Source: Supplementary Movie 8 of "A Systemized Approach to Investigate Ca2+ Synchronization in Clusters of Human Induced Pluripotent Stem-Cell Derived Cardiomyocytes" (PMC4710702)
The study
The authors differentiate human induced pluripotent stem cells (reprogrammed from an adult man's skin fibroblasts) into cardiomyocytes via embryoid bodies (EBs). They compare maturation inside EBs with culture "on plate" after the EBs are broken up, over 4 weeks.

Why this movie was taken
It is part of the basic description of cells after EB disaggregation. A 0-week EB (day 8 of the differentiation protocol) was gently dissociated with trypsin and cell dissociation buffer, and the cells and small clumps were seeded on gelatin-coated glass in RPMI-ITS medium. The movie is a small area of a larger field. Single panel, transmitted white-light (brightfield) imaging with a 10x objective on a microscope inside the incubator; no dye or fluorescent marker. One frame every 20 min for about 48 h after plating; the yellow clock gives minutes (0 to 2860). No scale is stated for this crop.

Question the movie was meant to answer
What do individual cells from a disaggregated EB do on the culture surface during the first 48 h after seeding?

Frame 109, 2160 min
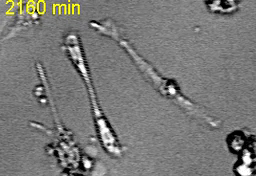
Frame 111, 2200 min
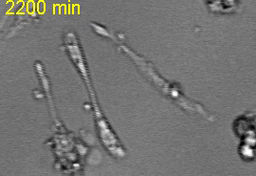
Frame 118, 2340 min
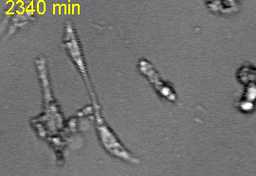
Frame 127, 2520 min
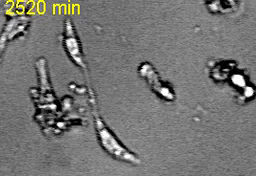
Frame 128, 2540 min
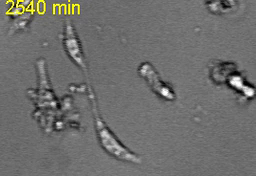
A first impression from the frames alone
The sisters move to opposite ends of one rod but stay joined by a thin shaft for over 13 h. The frames show two clearly separate spheres after division (1060-1100 min) and a side-by-side pair with a lengthwise line (1440 min). From 2040 min two thick bodies sit at opposite ends of a narrowing shaft that never breaks. The shaft could be overlapping tails, an adherens-type contact under tension, or a retained cytokinetic bridge. It could also be one binucleate cell formed by late furrow regression, with its nuclei pulled apart. The last option matters because human cardiomyocytes can become binucleate through incomplete cytokinesis, but the cell's lineage is unknown here and the earlier dividing line argues against it. Which option is right is inference.

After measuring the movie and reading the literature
Sister cells slide apart, staying joined by thin shaft
In the one cell division seen, the two daughters first lie side by side, then sit at opposite ends of a thin shaft to the end of the movie, most simply explained as two cell tails in contact, though the movie cannot prove it.

What cannot be tested comes first. Whether the shaft is two tails, a leftover division bridge or one continuous cell needs membrane, tubulin or nuclear labels, and this movie has none. There is one division, so everything here rests on 1 of 1 pairs.

The event itself is clear. The cell rounds up and becomes two complete spheres by 1060 min. One daughter flattens and stretches while the other stays round for about two hours. They then lie side by side with a dark line between them, which later crosses the rod obliquely. From about frame 103 the bodies sit at opposite ends of a thin shaft, and they remain so to the last frame, 820 min later. The image does not drift, and the full-field Movie 6, the same recording, shows the same link.

The link fades. Its weakest point falls from 6.1 to 1.7 noise units, against control medians near 1; by the last five frames it only equals the top of the control range, and in one frame it is at background. No gap is visible, but a small one late on could be missed.

A bead moves about 19 pixels along the shaft in 4.3 h and stops, and contrast just above it is about twice that just below. I first took this as the end of one tail lying on another. Further checks weakened that. The flanks are equally far apart above and below the bead in frames 133-137, loose debris lay beside the bead while it moved, and the mother's own tail carried a bump before division.

Two separate sisters with tails in contact still explains most: independent spreading, the dividing line, and a mother that made equally long thin tails alone. I put it at 65%. A retained bridge, at 20%, would have to last about 30 h, against about 8 h in mouse ES cells, and survive traction that breaks most fibroblast bridges. A binucleate cell, at 7%, fits poorly with independent spreading.

The paper reports this as its only division and, in the passages, Figure 3 and supplement I read, says nothing of what the daughters did next. Long contact between sisters is known: muscle satellite cell sisters can stay together for over 23 h. What is left as new is only the shape and duration in one pair of unidentified cells, which is a modest result.

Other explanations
1. Retained cytokinetic bridge, possibly hidden within the side-by-side contact, about 20%. For: sister bridges can last hours (8.2 +/- 3.8 h in mouse ES cells); a bead on a thin link resembles a midbody. Against: about 30 h is far longer; fibroblast bridges in a delayed-abscission assay mostly broke under traction within 9 h on stiff matrix. Not tested here.
2. Binucleate cell after late furrow regression, about 7%. For: hiPSC cardiomyocytes can become or remain binucleate (about 0.5% and 0.1% of cells). Against: independent spreading, dividing line, bodies moving apart; binucleate fibroblasts moved as one unit. Nuclei are not resolved.
3. Nanotube-like tube formed as touching cells part, about 5%; only an abstract seen; not tested.
4. One tail from one sister only, touching the other body, about 2%; not separable from tail overlap on these pixels.
5. Replacement of a sister, about 1%: no swap seen at 20-min steps in the frames viewed.
6. Line drawn by contrast processing: rejected, the link is also in Movie 6.

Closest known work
Nearest opened: PMC3157006 (passages): muscle satellite cell sisters stay associated for hours, some to the end of filming (23+ h), and unrelated cells associate about as long. Same: sisters in contact for about a day. Differs: cells on myofibres, no drawn-out shaft in the passages read.
PMC7594744 (opened, passages): mouse ES sisters keep bridges 8.2 +/- 3.8 h, with tubulin and FRAP. Differs: true bridge, shorter.
PMC5823655 (opened, passages): fibroblast bridges pulled until they break. Differs: rupture, not persistence.
PMC8880351 (opened, passages): hiPSC cardiomyocytes divide or binucleate in time-lapse. Differs: no long shaft in passages read.
PMC5161303 (opened, passages): colliding cells stick or walk past one another. Differs: model of unrelated cells on stripes.
PMC13237313 (abstract only): nanotubes by cell dislodgement.
Left as new: only the shape and duration in this one pair of unidentified cells.

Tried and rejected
Corridor tracing in a check jumped to debris and was not used. Body-width profiles were too patchy to time nuclear movement. Checks failed on an import. I first read the change at the bead as a step in thickness; the width measurement did not support that in frames 133-137, so it is now called a contrast step and the leading explanation lowered from 75% to 65%. I first treated the bead as free of debris; a check shows debris beside it while it moved. Movie 6 was too coarse for the step. The literature search was limited to 10 queries.

